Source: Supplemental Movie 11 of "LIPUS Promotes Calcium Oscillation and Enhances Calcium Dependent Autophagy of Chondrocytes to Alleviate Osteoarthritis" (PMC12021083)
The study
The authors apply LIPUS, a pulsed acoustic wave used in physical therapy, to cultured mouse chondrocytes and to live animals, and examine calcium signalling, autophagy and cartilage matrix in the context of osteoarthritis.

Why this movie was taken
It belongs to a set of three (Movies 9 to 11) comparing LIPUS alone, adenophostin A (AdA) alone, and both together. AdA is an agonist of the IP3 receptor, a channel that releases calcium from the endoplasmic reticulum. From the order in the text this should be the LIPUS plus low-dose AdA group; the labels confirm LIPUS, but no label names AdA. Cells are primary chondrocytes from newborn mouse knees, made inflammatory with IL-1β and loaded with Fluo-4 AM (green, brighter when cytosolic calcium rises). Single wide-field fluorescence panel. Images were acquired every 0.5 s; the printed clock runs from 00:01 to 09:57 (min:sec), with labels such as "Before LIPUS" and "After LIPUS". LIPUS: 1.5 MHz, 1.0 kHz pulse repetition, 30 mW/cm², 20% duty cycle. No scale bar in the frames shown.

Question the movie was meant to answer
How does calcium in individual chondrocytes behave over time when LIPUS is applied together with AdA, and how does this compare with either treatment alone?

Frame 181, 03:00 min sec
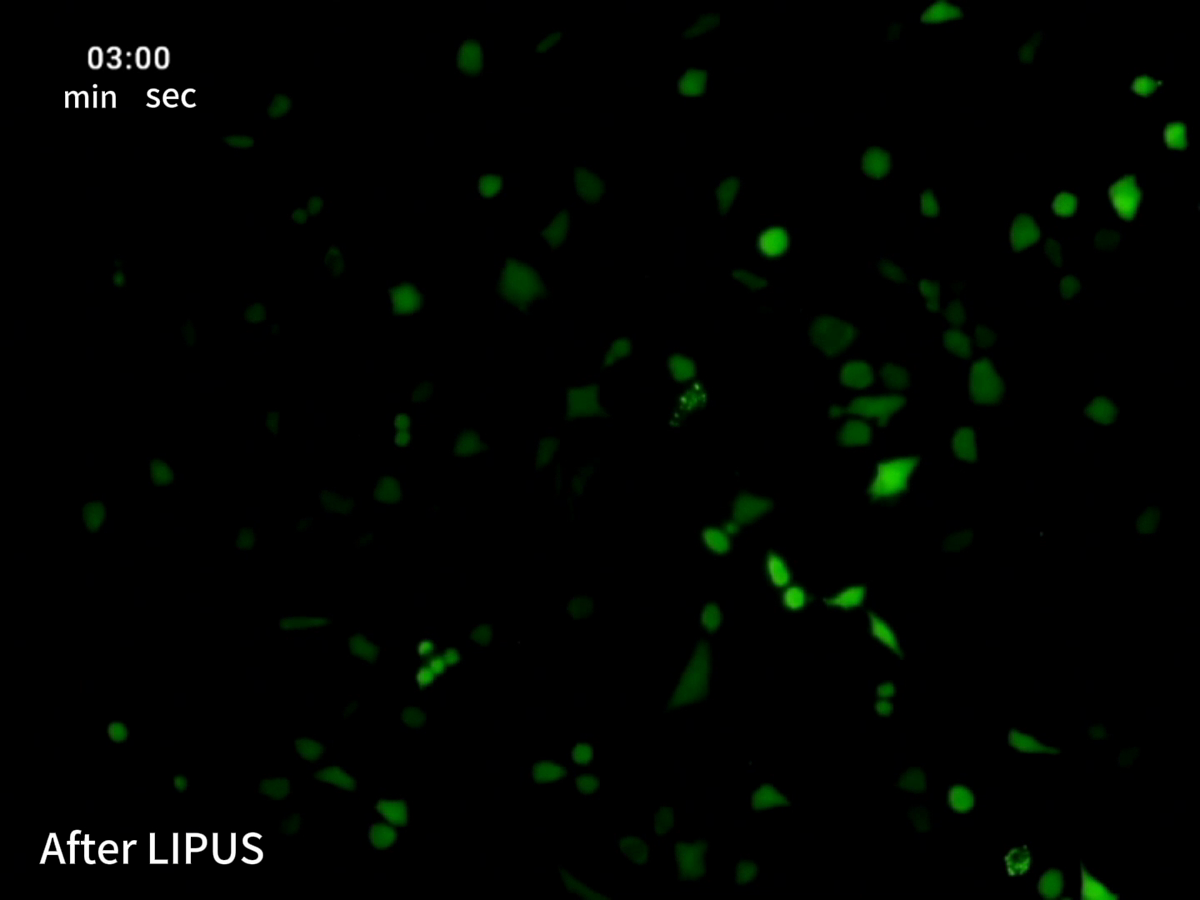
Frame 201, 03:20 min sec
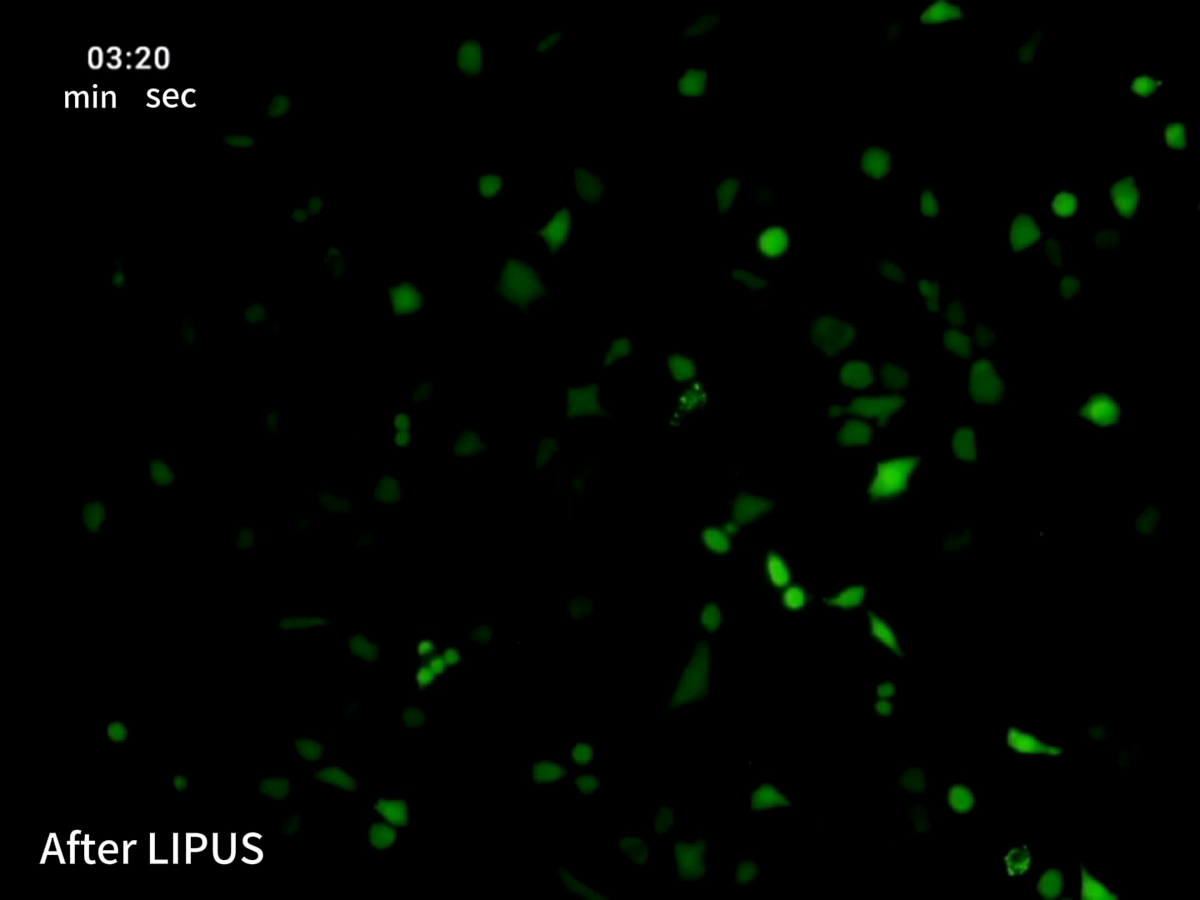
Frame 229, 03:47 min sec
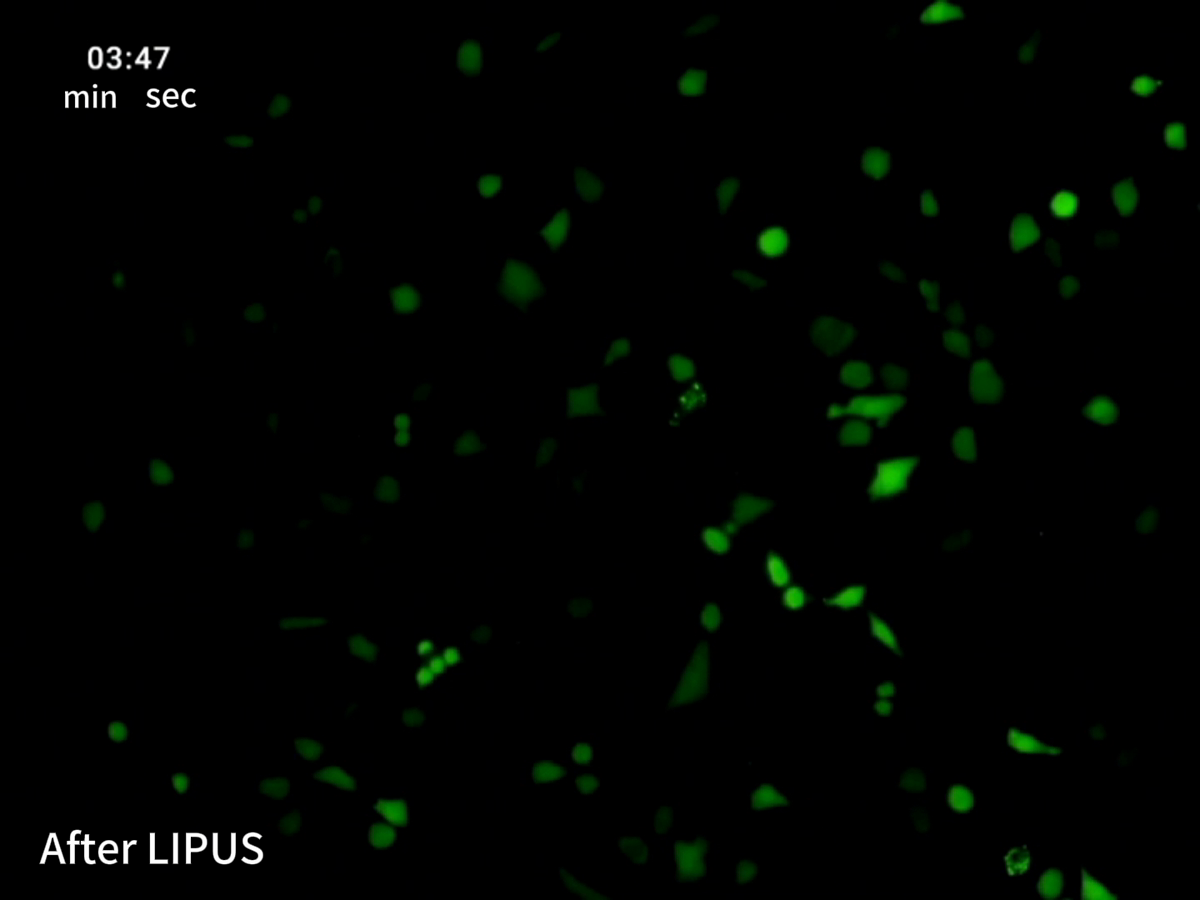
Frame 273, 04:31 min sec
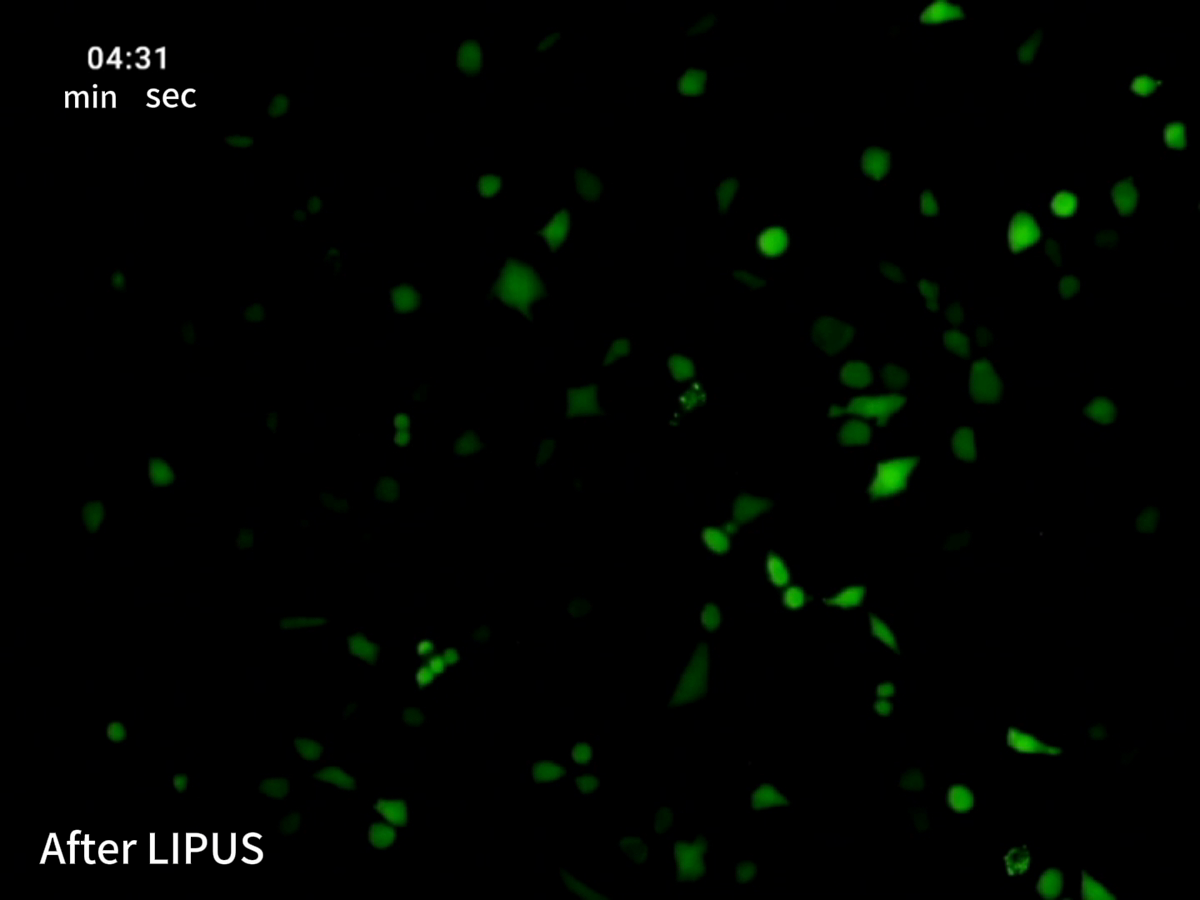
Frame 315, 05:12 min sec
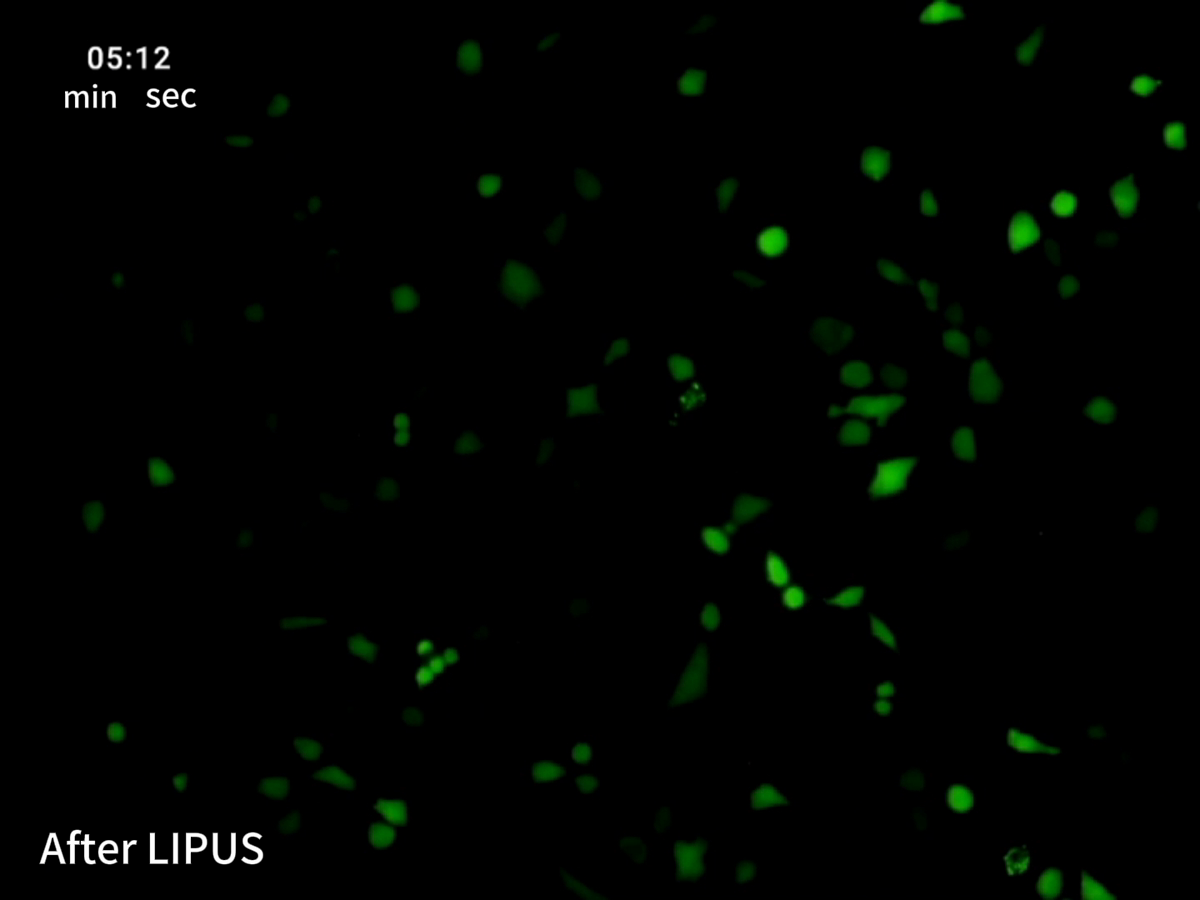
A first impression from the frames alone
Chondrocytes in the upper right are recruited one after another from the field edge inward, over minutes, and several stay raised. Seen in frames and notes: the right-edge cell rises at about 02:35-02:47, the polygonal cell just inside it from 02:56, the isolated cell right of the cluster at about 03:10-03:22, the rounded upper-right cell peaks near 03:46, the cell beside it peaks near 04:26, and the small cell above the cluster peaks at 05:24. The onsets run in spatial order toward the centre, with gaps of tens of seconds. The neighbour test in the notes looked for near-coincident firing and would miss so slow a sequence. Established knowledge: gap-junction or ATP calcium waves usually cross neighbours in seconds, so this would be too slow for a classical wave. Inference: possible causes are a slowly spreading messenger, uneven arrival of drug, graded acoustic exposure, or cells in one region crossing threshold in turn. The order was picked out afterwards among many asynchronous events, and cells elsewhere, such as the lower-right elongated cell, do not fit it, so chance is a serious alternative.

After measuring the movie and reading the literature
Cells lighting up in order is probably chance
Six cartilage cells in one corner of a single movie do brighten in order from the edge inward over about two and a half minutes, but an equally ordered group turns up somewhere in the picture in about nine of ten random shuffles, so chance explains it well enough.

The tests that would show a cause (a blocker, flow from a known side, a rotated transducer, repeat dishes) cannot be run on these files, and the test best matched to the claim came out against it.

What is seen is real as a list of times. All six cells named by the first reader rise in order from the right edge inward, at frames 160, 179, 196, 212, 240 and 313. They are separate calcium rises, not drift, focus or splicing. Taken alone, the seven cells in that corner that first fire in frames 150-330 give a correlation of -0.96 with position (p=0.0005, uncorrected).

That p value ignores how the group was found. Letting corner-sized boxes, time windows and directions vary, the best group in the movie is indeed these six cells, but shuffled onsets produce one at least as ordered in 91% of 300 shuffles. Including the two central cells that fire earlier removes the correlation (9 cells, rho -0.03), as does including all 18 responders in the corner (rho -0.27, p=0.28). Four of eight cells within 50 px of the edge row show no event, later rises do not keep the order, and 17 of 24 events at the time of the main sequence lie elsewhere. Staying raised is not special either: neighbours without a transient also end 1.4-1.8 times higher.

Some results point the other way. A strict straight-row test finds this single row with p=0.005-0.05, though its rules followed the observation and looser versions give 0.02-0.41. Nine right-side cells also order in x in that window (uncorrected). The whole-field neighbour test has little power for a small front (12-32%). No ordered row occurs in 4 of 4 other movies opened, but these offer few rows to test. I judge chance about 77% likely and a true slow front about 6% as the novel case.

Lagged spread between neighbouring chondrocytes is known within chondrons of human cartilage (PMC5719003), and slow IP3-receptor waves in fly epithelium (PMC4980486), so slowness itself is no objection.

The source paper tests no spatial order. Figure 6C appears to plot three of the six cells, but on a clock about 1.19 times the movie's plus 10 s (ten peaks read by eye). In the movie the edge cell rises under 'With LIPUS'; in the figure, after LIPUS stopped. Figure S8 could not be opened. Until that clock is settled, neither source can say whether these cells responded during or after ultrasound.

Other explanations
No rival mechanism was tested: no blocker, flow or transducer rotation exists in the data.
1. Slow cell-to-cell spread (diffusing messenger, ATP, IP3 relay): about 10%. For: 6 of 6 named cells in x order; strict row test; three legs at 0.90-0.94 px/frame. Against: first leg 2.1 px/frame; 4 of 8 cells by the row silent; centres 25-40 px apart against a half-height diameter of about 12 px, so no visible contact, though thin processes cannot be excluded; not repeated; a check scan.
2. Graded acoustic exposure or drug arrival from the right: about 5%. For: 9 right-side cells over all y ordered in x in one window (rho -0.90, uncorrected); row cells drift up during the labelled LIPUS period. Against: c45 and c57 fire before the edge; no whole-field gradient (rho -0.02); baseline change at frames 150-178 is unrelated to x (rho 0.05), although a weak one exists late (frames 560-595, rho 0.22, p=0.02).
3. One cell class or dye loading crossing threshold at its own times: about 8%. For: baseline change follows baseline brightness (rho 0.42 and 0.49). It explains clustering of responders, not order.
4. Drift, focus, bleaching, splicing: under 1%.

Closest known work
Nearest opened: PMC5719003. Human cartilage explants; spontaneous calcium peaks pass with a lag between neighbouring chondrocytes in one chondron; extracellular messengers suggested. Same: chondrocytes with ordered lagged peaks. Differs: close-packed cells in matrix, no LIPUS or AdA. It cites Kono 2006 (not opened) for spontaneous signals that do not propagate unless mechanically stimulated.
PMC12021083 (source, opened): asynchronous oscillations and delayed peaks, no spatial order.
PMC4980486 (opened): fly wing discs, slow IP3-receptor and gap-junction waves, about 0.4 um/s, on mechanical stress. Differs: continuous epithelium, repeated, with knockdown. It shows that slowness alone does not exclude an intercellular wave.
PMC5640625 (seen in search only): astrocyte waves via gap junction and ATP.
Left as new: only a slow front in sparse cultured chondrocytes under LIPUS plus AdA, which is not established here. No such report in checks (titles and abstracts, open PMC).

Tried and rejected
Whole-field regression, nearest-neighbour and <60 px pair timing, direction-limited chains, ordered-neighbourhood scan and corner-and-window scan: none significant in Movie 11. One pair statistic in Movie 9 from frame 61 gave p=0.002 (67 vs 137 frames, n=30), meaning neighbours closer in time, not in sequence; its nearest-neighbour test gave p=0.145, and it is one of many tests, so it is not claimed. Movie 9 events at frames 1-5 come from its opening frames and were dropped in a check-type and row tests. My earlier reading that c51 fires out of order was wrong for x: it fits x order, and breaks order only by distance from c11. Not done: rise direction inside single cells, digitising Figure 6C. In a check, printed p for zero observed rows is the chance of seeing any, not a significance level.

